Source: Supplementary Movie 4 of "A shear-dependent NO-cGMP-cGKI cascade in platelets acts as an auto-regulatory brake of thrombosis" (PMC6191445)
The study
The authors use mice whose platelets carry a fluorescent cGMP sensor (cGi500, FRET-based) to follow cGMP in living platelets. They test how nitric oxide, blood flow and the enzyme NO-sensitive guanylyl cyclase (NO-GC), which makes cGMP, relate to clot formation.

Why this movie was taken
It follows platelet cGMP in living, anaesthetised mice after a laser injury to an arteriole of the cremaster muscle. No nitric oxide donor was added. Left: control mouse. Right: mouse lacking the NO-GC β1 subunit in platelets. Both express the sensor in platelets. Intravital spinning disk confocal microscopy; colours show the CFP/YFP emission ratio, with brighter colours meaning higher cGMP, not more sensor. Both panels were evaluated in parallel. Broken white lines in the first frame mark the vessel walls and are absent from the last frame. One frame per second; clock 00:00:00 to 00:04:59 (h:min:s). Scale bars 20 µm.

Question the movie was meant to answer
Does cGMP in the platelets of a thrombus change over time after laser injury, where, and does this depend on platelet NO-GC?

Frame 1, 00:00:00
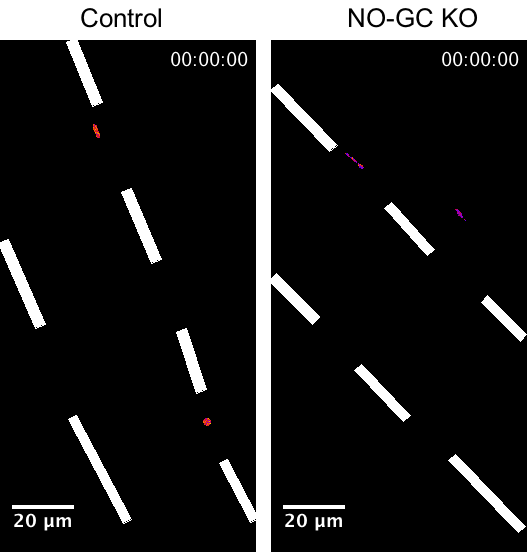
Two arterioles of the cremaster muscle, each about 42-44 µm wide between the marked walls, carry platelets that express the cGMP sensor cGi500. Blood runs from the upper to the lower end of each vessel (arrows in the companion recording of the same vessels), so the lower end of a thrombus is its downstream end. Endothelium, red cells and plasma are present but unlabelled, so the dark lumen is not empty, and fast-flowing platelets may escape detection. From other work, endothelial nitric oxide diffuses into platelets and binds the haem of NO-GC, which makes cGMP from GTP. cGMP then activates cGMP-dependent protein kinase I, which damps calcium release and restrains activation and aggregation, while phosphodiesterases degrade it. When cGMP binds cGi500, FRET falls and the CFP/YFP ratio rises. Injury recruits platelets into a thrombus, and with no NO donor given, the movie tests whether endogenous NO raises their cGMP. Loss of the β1 subunit removes functional NO-GC, making the right panel the control for enzyme dependence.

No thrombus has formed yet. The control vessel shows two small objects along one wall, perhaps single platelets or tiny groups. The knockout shows one thin streak at the wall and another outside the marked vessel. In the companion brightness recording these belong to structures about 15 and 30 µm long beside and outside the wall, so they are probably fixed tissue rather than captured platelets. They therefore say nothing secure about resting platelet cGMP in either genotype.

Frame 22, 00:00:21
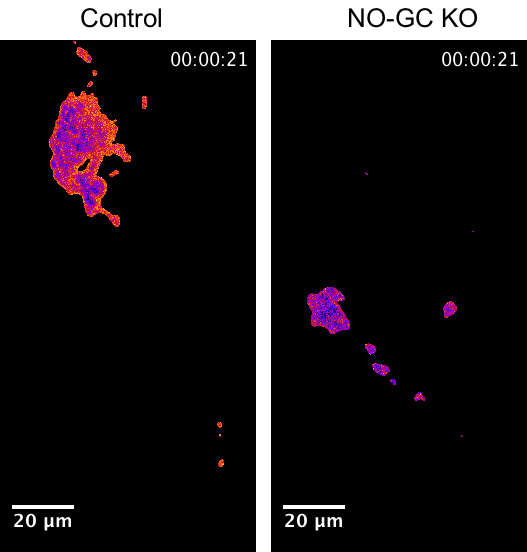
Platelets are now being captured and are cohering into thrombi in both arterioles, so the injuries have probably been made, though the laser pulse itself is not visible. In the control, scattered platelet groups collect at one wall by 10 s, merge by 14 s, and form a mass about 40 µm long by 21 s, with strands reaching out from it. In the knockout, faint platelets also gather at the opposite wall by about 10 s in the companion brightness recording. They appear in the ratio display as an aggregate about 13 µm across by 18 s, with small clusters strung downstream along that wall. Capture therefore starts at about the same time, and the later size difference says little with one vessel each, since injury strength can differ.

The sensor ratio is higher in control platelets, especially at the thrombus rim and in single platelets, while the interior has become lower as it packs. Flow-contacting platelets may hold more NO-GC-made cGMP and sheltered ones less. However, in both genotypes the ratio is lower wherever the sensor is brighter, so dense packing and faint edges could draw much of the same pattern. Knockout platelets read lower even where the sensor looks equally bright, which fits NO-GC dependence if both panels share the same brightness scale.

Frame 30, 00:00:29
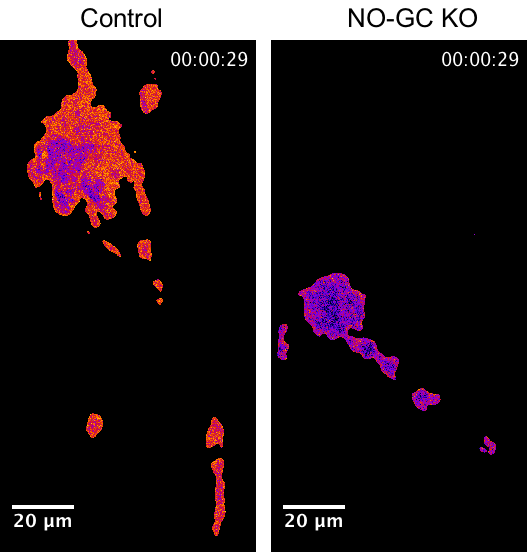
Both thrombi are growing by adding platelets faster than they lose them. The control mass widens from about 27 to 40 µm, its gaps fill, and a strand joins its upstream end. Densely packed platelets lie toward the lumen and read low. The high-ratio zone spreads from a rim into a broad region on the other side, along the injured wall and up to about 6 µm beyond its marked line. In the companion recording the sensor signal there is faint and diffuse. The zone may hold loosely packed platelets rich in NO-GC-made cGMP, but out-of-focus light and wall background next to a bright mass could also raise the ratio, so its breadth alone does not settle the matter.

The knockout aggregate expands from about 14 to 22 µm and joins neighbouring clusters, yet stays low beyond its thin rim. A small separate cluster nearer the far wall vanishes by 24 s, embolising or leaving focus. Because the knockout core also reads lower than its edge, the control's low core need not reflect cGMP breakdown alone. Where the sensor is equally bright, control platelets still read somewhat higher, and this smaller difference is the one that best fits NO-GC.

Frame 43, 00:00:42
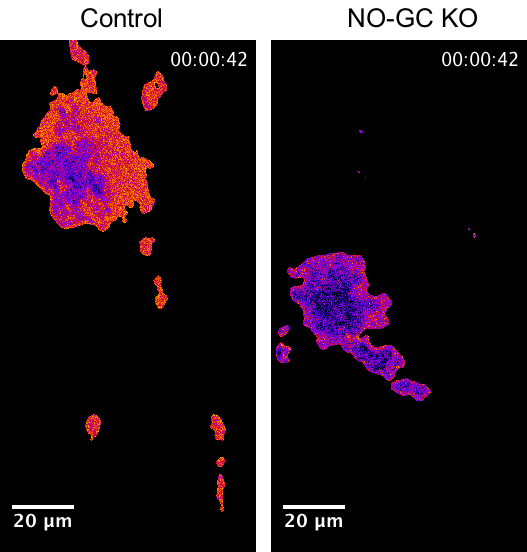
Both thrombi are still recruiting platelets, and the control packs more densely on its luminal side. Loose high-ratio platelets attach along its upstream edge around 33 s and their gaps close by 38 s. The clefts between the downstream lobes also fill, and the side strand is largely absorbed. The low-ratio area, which had shrunk by 29 s, spreads and deepens, and a new low patch appears in a previously high upstream region by 42 s. The sensor brightens in step, and platelets of a given brightness read much as before. Packing therefore explains the lower readout without any platelet losing cGMP, although shelter from NO or more phosphodiesterase activity could add to it. The flank that stays high runs along and about 8 µm beyond the injured wall, so flow exposure is not its obvious feature.

The knockout aggregate widens from about 22 to 33 µm and fuses more broadly with its neighbouring chain. Its ratio stays low, and its core also drops further below its margin as it brightens. A packing gradient thus develops without NO-GC. What the knockout lacks is the control's higher level at equal brightness and its wide, faint high-ratio zone.

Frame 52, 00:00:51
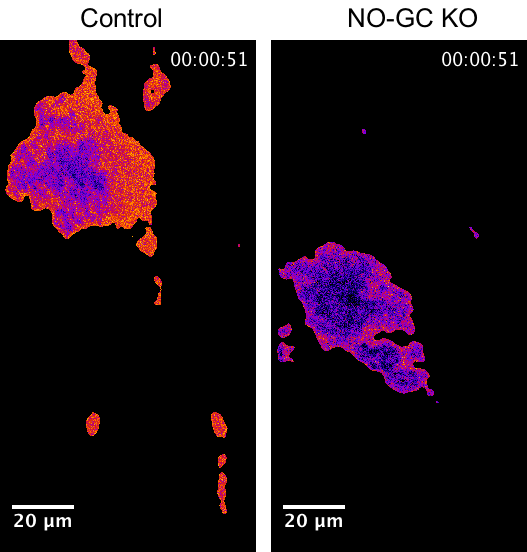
Both thrombi keep gaining platelets, and the control ratio is now distinctly one-sided rather than simply high at the rim and low inside. The control mass widens from about 43 to 49 µm, mainly by extending its low-ratio flank about 7 µm farther into the lumen, and most of that extension reads low to intermediate almost to its edge. The broadly high flank lies on the opposite side, over the injured wall. Newly added luminal platelets therefore do not stand out as cGMP-rich, even though they face the flow. They may lose cGMP within seconds, but they also form the brighter, more densely packed part of the thrombus, which reads low in both genotypes. Loosely attached platelets at the upstream edge close their gaps by 51 s, while a strand to a nearby downstream cluster forms around 46 s and parts again, so some contacts remain weak.

The knockout aggregate widens faster, from about 33 to 44 µm, and its chain absorbs the last separate cluster. Its new lobes read slightly above the core but never reach the control's high range, so adding fresh platelets without NO-GC does not reproduce that zone. The control zone's faint signal still leaves part of the contrast in doubt.

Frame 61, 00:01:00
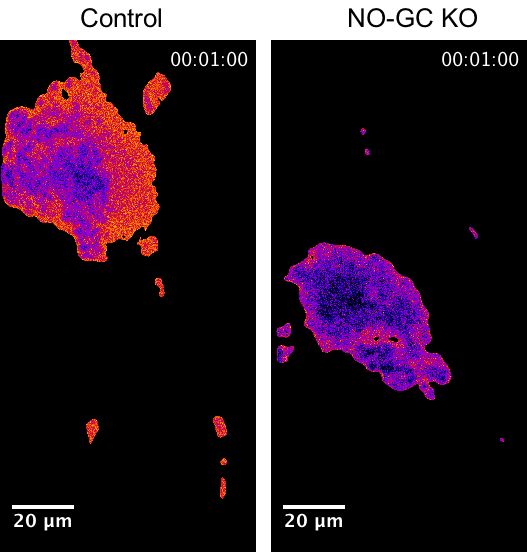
The control thrombus is now growing almost entirely on its low-ratio side, which faces the lumen, while the high-ratio flank advances only 1-2 µm because it lies against the injured wall. On the luminal side, a shoulder fills in by about 10 µm and a lobe at the downstream end lengthens by about 8 µm. That lobe reads low within 2-3 s of appearing, so luminal platelets do not need long shelter to read low. The mass now spans most of the 42 µm lumen, and its high-ratio flank extends roughly 10 µm past the marked wall. Platelets or blood may have spread into the injured wall, or light from other depths may overlap it; the sensor signal there is faint. Platelets joining the upstream edge still read high. The slow advance of the high flank is better explained by the wall than by cGMP restraining growth.

Knockout platelets bridge the cleft to the neighbouring chain by 54 s and nearly close it by 60 s, widening the whole to about 54 µm. That closing seam reads above the core without NO-GC, so loose packing alone lifts the ratio modestly; the broad control zone remains absent.

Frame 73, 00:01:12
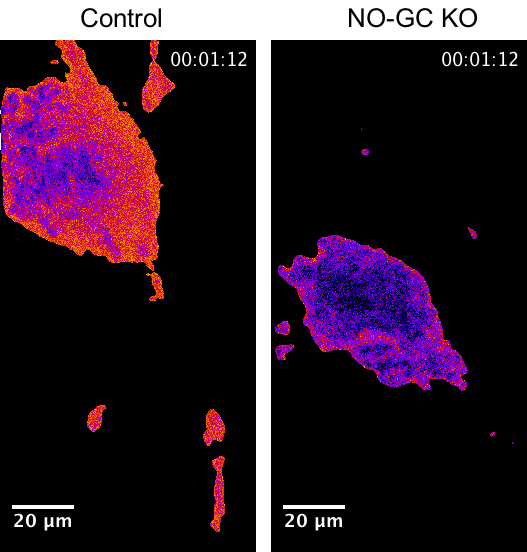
The control thrombus is now consolidating at its downstream margin. A separate high-ratio cluster fuses with that margin by about 64 s, and the cleft beside the low-ratio lobe closes by 68-72 s. The lobe's low area meanwhile shrinks to small patches. The lobe also loses sensor brightness in the companion recording, so its platelets have probably been replaced, covered or moved out of the plane; NO-GC-made cGMP could have risen, but the ratio alone does not show it. The flank over the injured wall again advances only about 1 µm. Platelets at the upstream edge attach and detach within seconds, and a thin strand now links a small downstream cluster at the wall. The mass reaches the edge of the field, so its width and its luminal side are underestimated.

The knockout aggregate seals its seam by about 68 s and lengthens from about 54 to 61 µm, staying low throughout. Fusion without NO-GC therefore brings no comparable rise.

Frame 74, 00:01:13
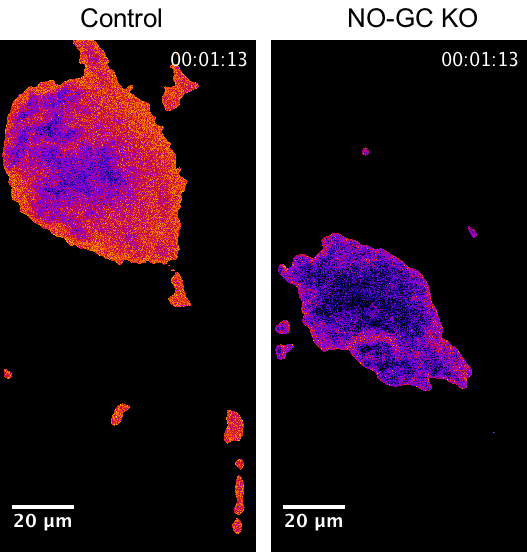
The control thrombus has not suddenly grown. Its tissue moved about 6 µm within a second, carrying the thrombus and the scattered fixed clusters together, probably through muscle movement or operator recentring. That brings the previously cut-off luminal flank into view, so the mass is really about 60 µm wide. Its low-ratio platelets now look more enclosed: a high-ratio margin several micrometres deep borders the downstream part of that flank, thinner upstream, while the low area comes close to the surface only between them. This corrects my one-sided picture, which the field edge exaggerated. Sheltered platelets may hold less cGMP than exposed ones, but the broadest high zone still lies over the injured wall, where the sensor signal is faint. The link to the downstream cluster parts and the chain beyond breaks up, but a focus change could contribute to both, and to the fading downstream low patches.

Knockout platelets are almost unchanged, staying low with only a thin rim. The deeper control margin fits NO-GC dependence, although fainter sensor signal is displayed in the control and would also make its margin look deeper.

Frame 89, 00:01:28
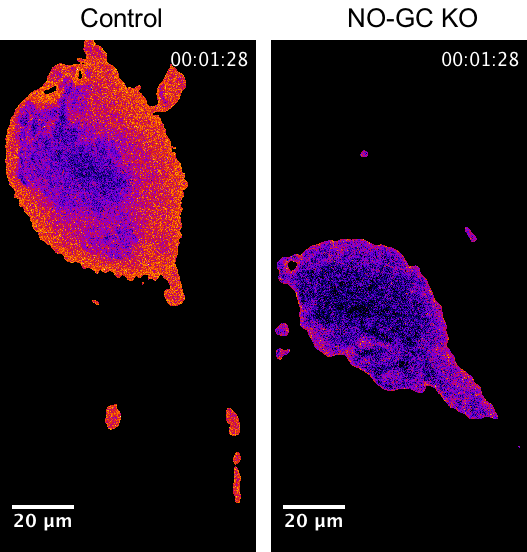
The control thrombus is sorting into a low-ratio core inside a high-ratio shell. The scattered low patches merge into one deeper central zone, while the high-ratio margin on the previously thin luminal flank becomes several micrometres deep and nearly continuous by 88 s. Total width stays near 60 µm, so growth is mainly local: the downstream margin advances about 5 µm, and platelets at the upstream edge attach around small gaps. The core is also where the sensor is brightest, and its brightness has risen as the low patches merged, so dense packing explains much of the fall. Less NO or flow reaching sheltered platelets could contribute. A low patch reappears near the downstream end by about 86 s, weakening the idea of a lasting cGMP rise there. The strand to the downstream cluster reforms by 76 s. A thin bridge reaches a cluster beside the upstream end by 88 s, but that cluster lies outside the marked wall and holds its place in the tissue, so it is probably not part of the thrombus.

Knockout platelets extend a tail by about 15 µm, mostly after 80 s, probably drawn downstream by flow. The tail reads only slightly above the core, and the raised seam fades as the mass compacts. Platelets without NO-GC therefore still aggregate and form a darker core, but do not build the wide, faint high-ratio shell.

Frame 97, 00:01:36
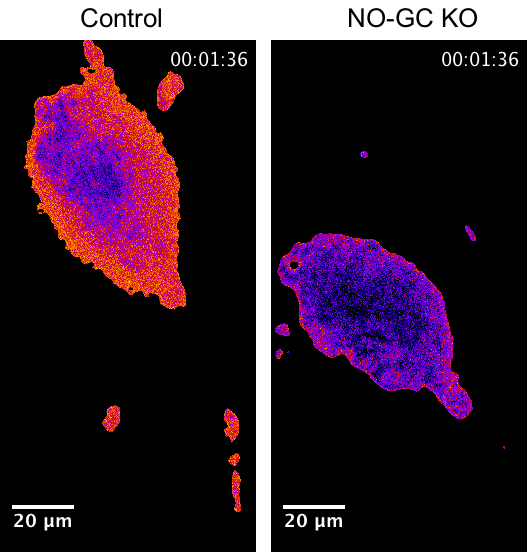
Both thrombi are now losing as well as gaining platelets. In the knockout, the tail stretches a further 10 µm or so, thins to a neck by 91 s, and its outer 15 µm or so is gone at 92 s, probably carried off as an embolus. This supports flow having drawn it out. The stump survives and the upper margin merges more fully with a side cluster, so shedding and recruitment run together, with cGMP staying low.

The control narrows from about 59 to 50 µm, mostly after 92 s, as the flank that recently gained a deep high-cGMP margin recedes and small pieces separate near the upper edge. Shedding, platelet contraction or a focus shift could each do this. The bridge to the upper cluster also parts, while the lower strand is absorbed into a broad tip. The core remains low but shrinks, and low patches reach close to the surface at the upper flank, so the shell I called nearly continuous is uneven and unstable there.

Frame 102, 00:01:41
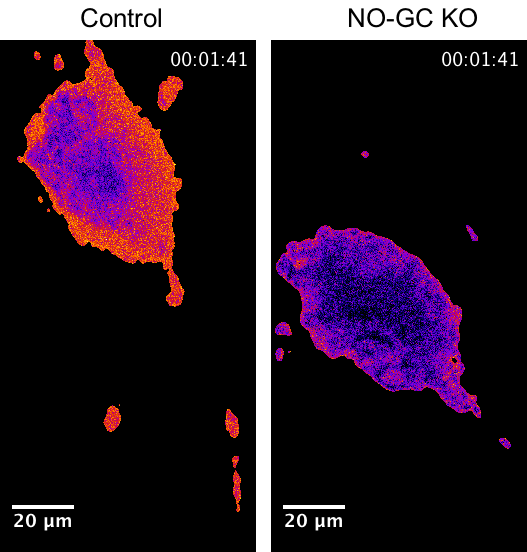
The control thrombus is now losing part of its downstream end, which favours shedding over contraction or a focus shift as the cause of its recent narrowing. That end draws out by about 5 µm around 100 s. Within the next second a piece roughly 15-20 µm long is gone, and a small cluster already lying at the wall remains, joined by a thin tether. The sensor signal falls sharply where the piece had been, so tissue really left the plane, probably pulled away by flow as an embolus. It read high but was faint, as expected for loosely packed platelets. The core stays in place. The high-ratio margin on the neighbouring luminal flank also thins sharply, so low-ratio platelets now lie almost at the surface, while small clusters separate from the upstream edge. Exposure to flow has not visibly raised their ratio within seconds; cGMP may lag, NO supply may be poor, or their dense packing may dominate the readout. cGMP might loosen shell platelets, but shear and position could suffice.

Knockout platelets fill the gap in the side cluster and advance the luminal margin by about 2 µm. The filled gap reads slightly raised, as the earlier seam did, while the mass stays low without NO-GC.

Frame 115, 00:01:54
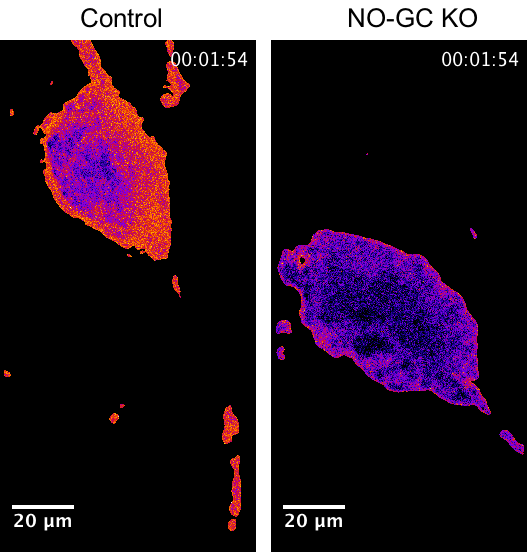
The control thrombus is still losing platelets faster than it gains them, and cGMP in its core is not falling further. Its width drops from about 51 to 41 µm. The flank with the thin shell retreats about 7 µm, mainly in two steps (101-103 s and 108-110 s), while the high-cGMP flank retreats only 2-3 µm. The deepest core stays nearly in place, so uneven shedding fits better than drift, although contraction may add to it. The tethered knob separates by 110 s but persists as a shrinking remnant, probably held at the wall. A thin high-ratio margin returns along much of the retreating flank and the low zone shrinks, so exposed platelets may regain NO-GC-made cGMP; edge noise or loss of low-cGMP platelets could look similar.

Knockout platelets instead advance the downstream shoulder by about 5 µm, absorbing part of the tail stump, and stay low. The opposite behaviour fits cGMP limiting thrombus stability, but injury and flow differences could explain it in one pair.

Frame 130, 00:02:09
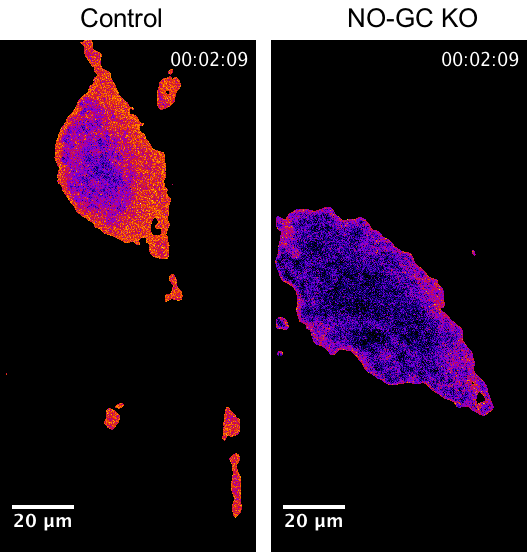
The knockout thrombus is remodelling along the flow and reaches its largest area, while the control keeps shrinking. Knockout platelets push the luminal margin out toward the upstream end by about 7 µm and absorb the former side cluster, while the side shoulder that had just advanced recedes about 5 µm. A strand of platelets is drawn out downstream at 119 s and becomes a broad tail by 122 s. Its tip necks and breaks away by about 126 s, regrows by 128 s with a gap in it, and loses several micrometres again at 129 s. The low-ratio core hardly moves, so flow probably reshapes and sheds a loosely bound outer layer around a firm centre. Weak cohesion there does not need NO-GC, which tempers my link between cGMP and instability. The mass covers about 2,500 µm² at 126 s against roughly 1,350 µm² in the control. That difference fits a cGMP brake on growth, but injury strength could also produce it.

The control narrows from about 41 to 37 µm, gradually and with a smoothing flank, so contraction may now contribute alongside shedding. Its high-ratio downstream margin loosens, with gaps opening and partly closing, while the core stays low but no lower. Fresh knockout margins read slightly raised, yet remain below the control's high range.

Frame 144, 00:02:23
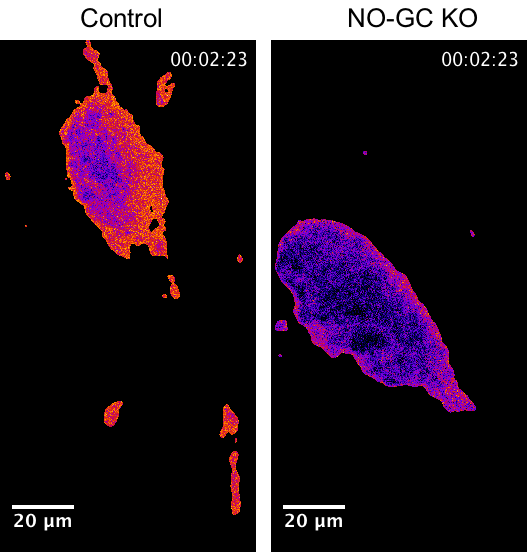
Both thrombi are now losing outer platelets, so net shrinkage no longer separates control from knockout. Knockout platelets recede about 6-7 µm along the luminal flank leading to the tail, mostly by 137 s. At the opposite end, the side cluster absorbed earlier is lost between 139 and 142 s. The tail gap closes early, but its tip keeps reshaping and narrows. Flow probably trims loosely bound platelets while contraction may help smooth the outline; the low-ratio core stays in place. This weakens my suggestion that opposite growth behaviour reflected cGMP-dependent instability.

In the control, a thin layer loosens from the luminal flank, nearest the low-ratio core, at about 138 s and is gone by 142 s, leaving that flank up to about 4 µm farther in. This peeling favours shedding over contraction there. Low-ratio platelets again lie close to the flow, while the flank over the injured wall stays broadly high. Flow exposure alone therefore does not account for the pattern, at least within seconds. Sensor brightness does better, since the luminal side is packed and bright and the wall side faint. Knockout platelets remain low even as new surface is exposed, still consistent with NO-GC dependence.

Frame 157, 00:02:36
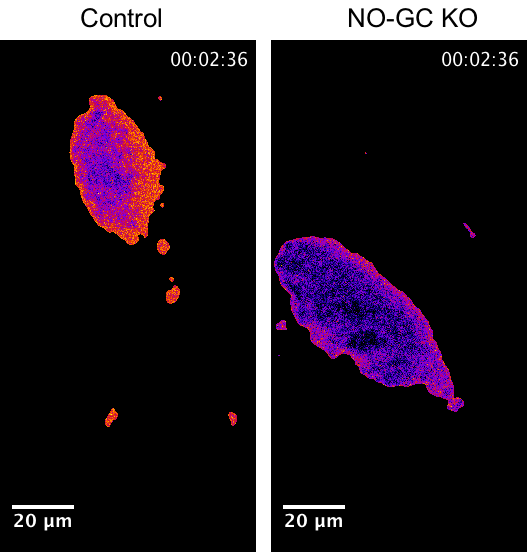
Both thrombi are being trimmed towards their firm centres, with loosely held platelets leaving first. In the control, the gap in the lower high-cGMP margin widens by 150 s and the corner breaks away by 152 s, leaving a knob about 4 µm across, probably held at the wall. The flank nearest the low-cGMP core recedes about 3 µm, mostly after 152 s. Upstream strands and distant clusters fragment or shrink while still reading high; their simultaneous loss suggests that a focus change may add to shedding. The core reads no lower, so losing high-cGMP platelets, rather than falling cGMP, could now lower the thrombus average.

Knockout platelets recede gradually by about 6 µm along the upper margin and less down that flank, while the opposite flank and darkest core patch stay put. Such smooth, one-sided retreat fits platelet-by-platelet erosion or contraction towards an anchor. The tail thins to a knob on a narrow neck. cGMP stays low, so trimming itself does not require NO-GC.

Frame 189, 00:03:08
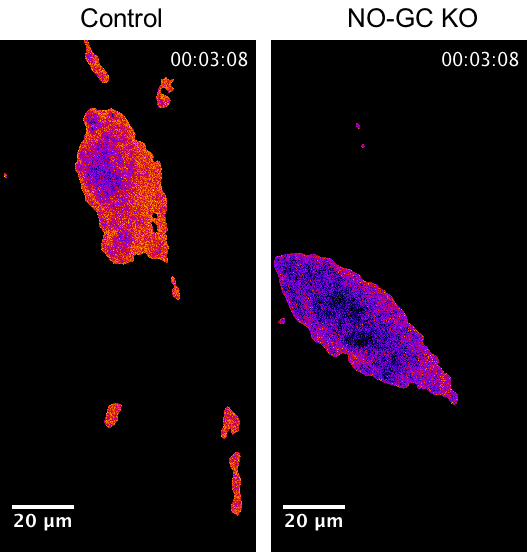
The control thrombus is rebuilding its high-ratio downstream end, while the knockout keeps shrinking. Control platelets reach toward the anchored knob at about 167 s, and strands along the wall-side flank repeatedly join and part from it. Between 183 and 188 s the connection broadens, leaving two small gaps. A modestly lower patch inside this new lobe may mark early packing, or simply greater thickness. The central low-ratio area becomes smaller, but the mass is also dimmer, so thinning or overlying platelets explain this better than recovering cGMP. On the luminal flank a low-ratio lobe juts out at 161-163 s and is gone within 2 s, and another stands there around 180-185 s and is gone by 187 s, so attachment there remains brief.

High-ratio strands and clusters reappear at several earlier sites by 172 s, which supports focus change as part of their previous apparent loss.

Knockout platelets recede gradually by about 5 µm along the luminal flank, and the tail loses its knob. The wall-side flank holds still, favouring continued erosion or contraction toward an anchor. The ratio creeps up over the whole mass as its sensor signal fades. With NO-GC absent, this slow rise probably reflects thinning rather than cGMP, and warns against reading the control's similar drift as synthesis.

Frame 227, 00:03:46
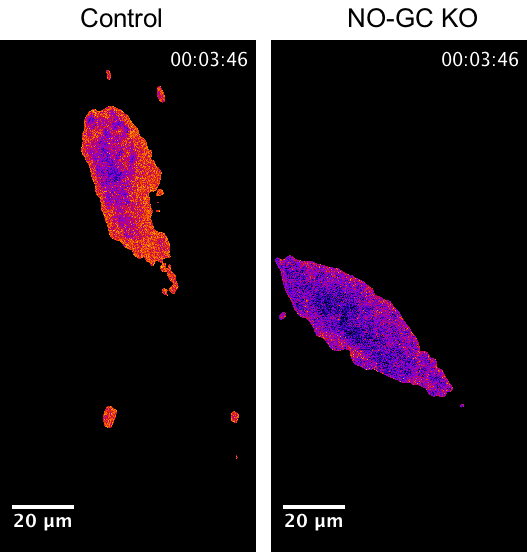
The control thrombus keeps exchanging platelets at its downstream end, so the rebuilding I described did not last. The lobe with the lower-ratio patch is gone by about 190 s, high-ratio tissue reaches back toward the anchored knob by 201 s, then narrows to a ball on a thin tether by 220 s. By 226 s the end has broadened again, with a fragmented strand linking it to the knob. Flow probably pulls weakly cohering platelets out while others attach.

The low-ratio core is less deep but stretches farther down the thrombus, which argues for redistribution rather than recovery of cGMP. A low-ratio lobe appears on the luminal flank, as before, by about 217 s and is gone by 224 s. Because distant fixed clusters enlarge at the start of that time, it may be packed tissue entering focus, not brief attachment as I suggested.

Knockout platelets recede only 2-3 µm along the luminal flank. The tail tip separates around 217 s, draws out again by 222 s and is lost at about 223 s. Their ratio continues to creep up as the mass thins and dims, yet stays below the control, consistent with NO-GC setting the difference between them but not the drift.

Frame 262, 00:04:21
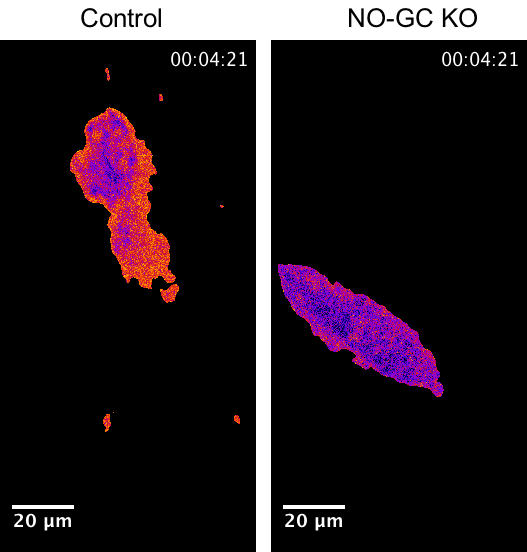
The control thrombus is still turning over its downstream end, breaking and rebuilding it within seconds around a more stable low-ratio upstream core. A hole opens near the downstream margin at 232 s, and by 235 s the main mass has shortened from about 51 to 37 µm, leaving a detached ball, probably held at the wall. High-ratio tissue reconnects with the ball by 249 s, and the mass reaches about 58 µm by 261 s. Shedding and recruitment probably alternate, though focus may exaggerate both, since distant clusters also fluctuate.

A lobe on the luminal flank appears by 255 s and persists while distant clusters stay small, so it is less easily explained by focus than its predecessor. Downstream of it, a waist narrows to about 13 µm by 261 s, probably where flow has stripped or stretched weakly cohering platelets.

Knockout platelets hardly recede now along the luminal flank. The tail draws out briefly near 247 s and then loses its tip. The whole mass, core included, reads gradually higher as its sensor signal fades. Without NO-GC this probably reflects thinning rather than cGMP synthesis; no control-like high zone develops.

